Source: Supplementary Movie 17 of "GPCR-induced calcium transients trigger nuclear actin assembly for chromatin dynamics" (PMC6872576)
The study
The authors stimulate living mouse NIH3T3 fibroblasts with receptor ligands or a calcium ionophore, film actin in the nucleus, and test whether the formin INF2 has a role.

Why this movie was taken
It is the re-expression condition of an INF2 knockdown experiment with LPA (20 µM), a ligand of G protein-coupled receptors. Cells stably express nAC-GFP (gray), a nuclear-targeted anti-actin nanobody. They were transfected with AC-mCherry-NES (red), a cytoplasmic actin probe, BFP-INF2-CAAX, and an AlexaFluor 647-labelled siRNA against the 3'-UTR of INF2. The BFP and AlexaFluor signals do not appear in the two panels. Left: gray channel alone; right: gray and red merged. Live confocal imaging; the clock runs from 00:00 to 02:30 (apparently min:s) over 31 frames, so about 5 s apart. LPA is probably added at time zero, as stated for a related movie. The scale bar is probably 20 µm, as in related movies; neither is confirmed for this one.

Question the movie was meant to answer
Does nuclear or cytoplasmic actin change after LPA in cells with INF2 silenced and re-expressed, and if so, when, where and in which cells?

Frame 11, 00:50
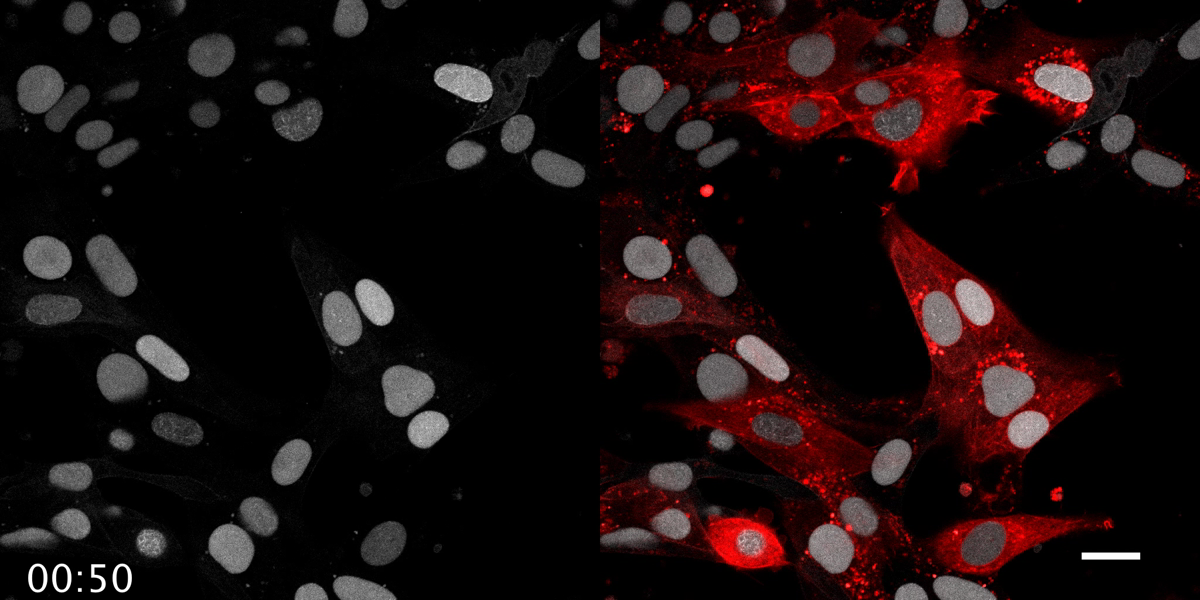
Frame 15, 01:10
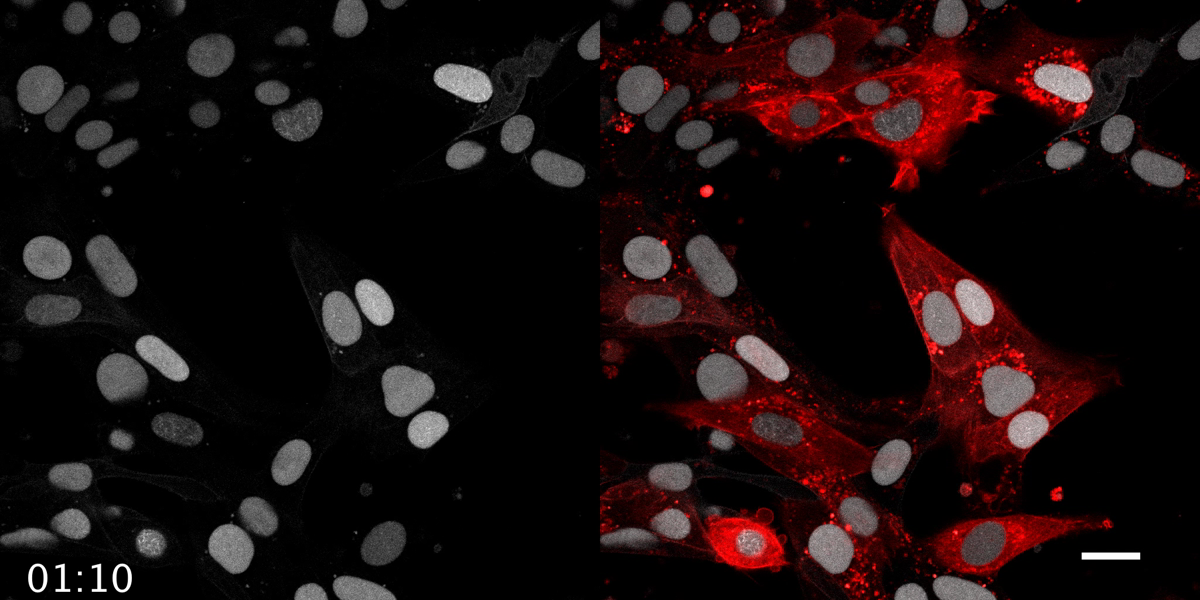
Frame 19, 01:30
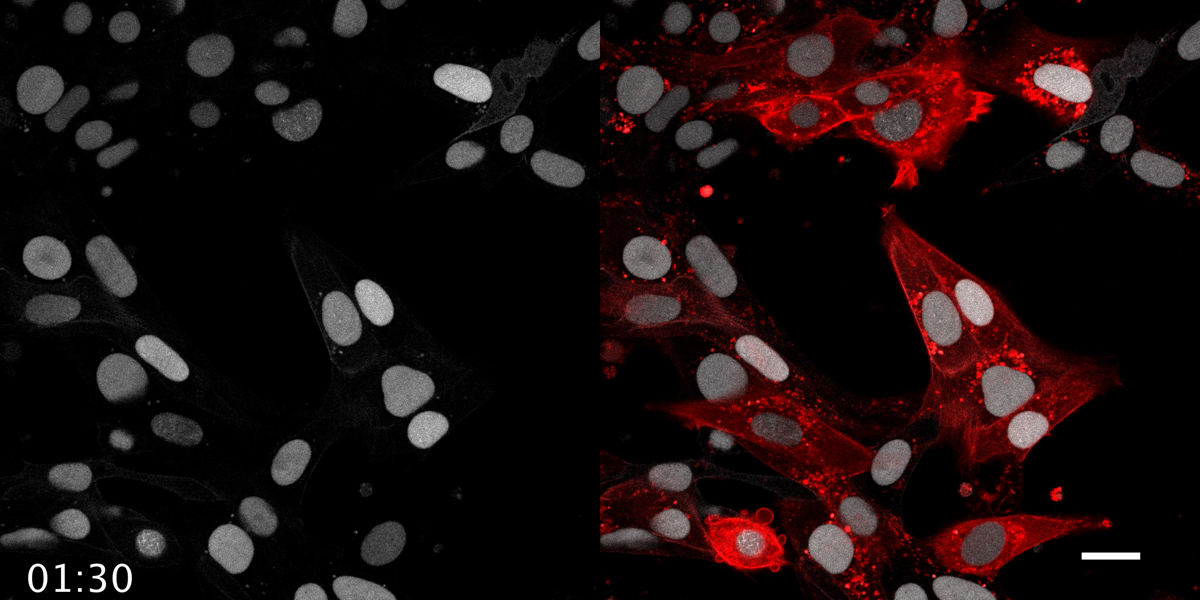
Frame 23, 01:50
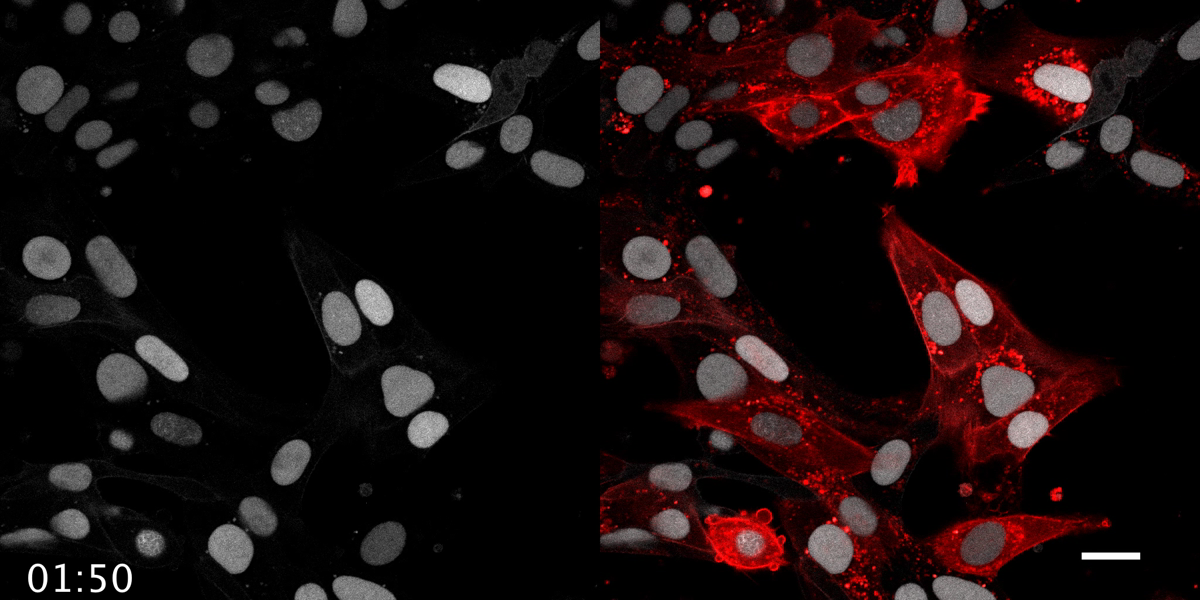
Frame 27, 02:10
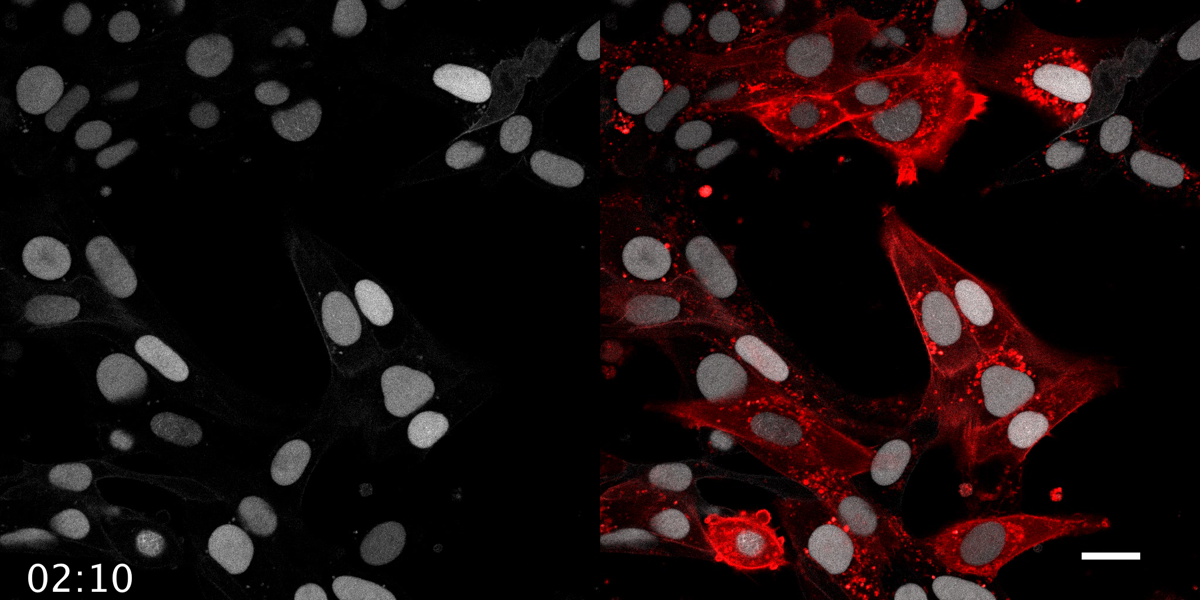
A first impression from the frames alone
The blebbing cell is also the one with persistent nuclear actin. Seen: rounded bulges are traceable from about 00:40, gain actin-positive outlines from about 01:00 to 01:30 and mostly shrink after 01:50. The nucleus of the same cell keeps its speckled mesh to 02:30 while other responding nuclei smooth out. The bulges begin when cortical actin is most depleted. Inference: a transient loss of cortex may open a window for blebbing, and contractility or pressure may prolong nuclear actin. Prolonged signalling or cell stress could cause both. It is one cell.

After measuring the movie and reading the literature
Cell bulges after LPA while nuclear actin lingers
In 1 of 2 cells seen to bulge after LPA, an actin mesh in the nucleus stayed unusually long; in the other it faded about as fast as in neighbours that did not bulge, so bulging does not explain it.

Two cells in the six LPA, thrombin and ionophore movies examined were seen to bulge after stimulation, and only one of them kept its nuclear actin unusually long. No available test can show cause: calcium, myosin activity, membrane and viability were not imaged, and INF2 level is visible only in a still.

What is seen is solid. In Movie 17 the cell's edge-to-interior actin ratio falls from 1.03 to 0.45 at 45-50 s and returns to 0.96 by 150 s. Bulges appear at the minimum, gain rims as the edge recovers, and mostly remain at the end. The nuclear mesh forms at 5-10 s and keeps 77-83% of its rise. Among 33 non-border responders in four movies it ranks second at about 145 s, behind a nucleus that only changes shape or focus. The first reader's contrast is too sharp: the other strong responders keep 45-53%, and two weak nuclei keep 81%. Focus shifts at the start and the nuclear section changes, so percentages are soft.

In Movie 15, with control siRNA and plain BFP, a thin cell repeats the edge loss and regrowth: ratio 1.79, then about 1.0, then 1.87, with a bleb from about 60-70 s. Its nuclear actin keeps 49% at 145 s and 27% at 180 s, within the range of unblebbed neighbours. Blebbing thus tracks edge loss in 2 of 2 cells but a long nuclear mesh in 1 of 2. The mesh also precedes blebs by about 35 s, so blebs cannot start it.

The edge loss matches the known calcium-mediated actin reset through INF2, and blebs through a weak cortex are expected. Supplementary Fig. 2F shows the Movie 17 cell among the brightest for BFP-INF2-CAAX. High INF2 may explain its long mesh, but a second bright cell neither blebs nor keeps its weak response, and ordinary variation or stress remain open. In siINF2 Movie 16, 0 of 25 nuclei pass the response threshold; this concerns the nuclear arm only.

The paper reports percentages of responding cells and a 60-120 s lifetime; Figs 1 and 3, Supplementary Fig. 2 and the passages read give no bleb or per-cell lifetime analysis. The nearest paper opened, PMC5140269, covers the reset. What is left as new is one cell in which nuclear actin outlasts a recovered cortex. A decisive test would time both in many cells against measured INF2 and calcium, adding myosin inhibition after nuclear assembly.

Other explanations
(a) Blebbing or contractility prolongs nuclear actin, about 7%. For: 1 cell. Against: the mesh appears at 5-10 s, about 35 s before blebs; the Movie 15 blebbing cell retains no more than neighbours; unblebbed x314,y538 in Movie 10 keeps 0.56. No inhibitor test available.
(b) Stress, dying or probe overexpression with prolonged calcium, about 20% for the long mesh. For: small, round, bright cell. Against imminent death: cortex returns to 0.96, blebs gain rims. Calcium and viability unmeasured.
(c) Focus or texture artefact for the persistence, about 8%: focus shift and changing section are real, but the mesh is visible and stable.
(d) Actin over or under the nucleus, or chromatin pattern, read as filaments: not excluded in one confocal section; the uniform first frame argues against a fixed pattern alone.
(e) Ordinary spread in nuclear actin lifetime, about 25%: retained fraction among 33 responders ranges widely and one outlier is weak evidence.

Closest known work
Nearest: PMC5140269 (calcium-mediated actin reset, eLife 2016; opened, keyword passages). Same: INF2-dependent, reversible cortex loss with interior actin, also with GPCR ligands. Different: the passages read do not describe blebs or intranuclear filament lifetime. What is left as new: one cell pairing rimmed blebs with a long-lived nuclear mesh, and a second with blebs alone.
PMC6872576 (source; opened): INF2-dependent transient nuclear actin; no bleb or per-cell lifetime analysis found.
PMC7817837 (STIM-Orai1 and blebs, Nat Commun 2021; opened by keyword): raised calcium enlarges blebs in DLD1 cells and rising calcium depolymerises actin, citing INF2; no nuclear actin passage returned.
PMC11549082 (SUN2, EMBO Rep 2024; opened by keyword): calcium-triggered nuclear actin; no bleb passage returned.
PMC12727941 (nuclear actin in ferroptosis): abstract only, a check.

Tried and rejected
Blebbing as predictor of nuclear lifetime: 1 of 2 cells, not supported. INF2 brightness alone: fails at x383,y543, and x204,y114, in a cell bright for BFP-INF2-CAAX, shows no nuclear rise. x291,y36 as a second persistent nucleus: shape or focus change. Border nuclei and first-frame focus jumps in Movies 10 and 18 inflate ratios; border nuclei were excluded in a check, but two Movie 10 nuclei still rising at the last frame (0.64, 0.59) were left in the count; one border nucleus in Movie 18 keeps 0.78. My first version said weaker responders keep 7-43%; that omitted two at 81% and is corrected. The Movie 15 bleb pixel count starts at 53 in frame 1 before falling to 0, so timing there rests on images plus that count. Checks failed in part and were rerun.

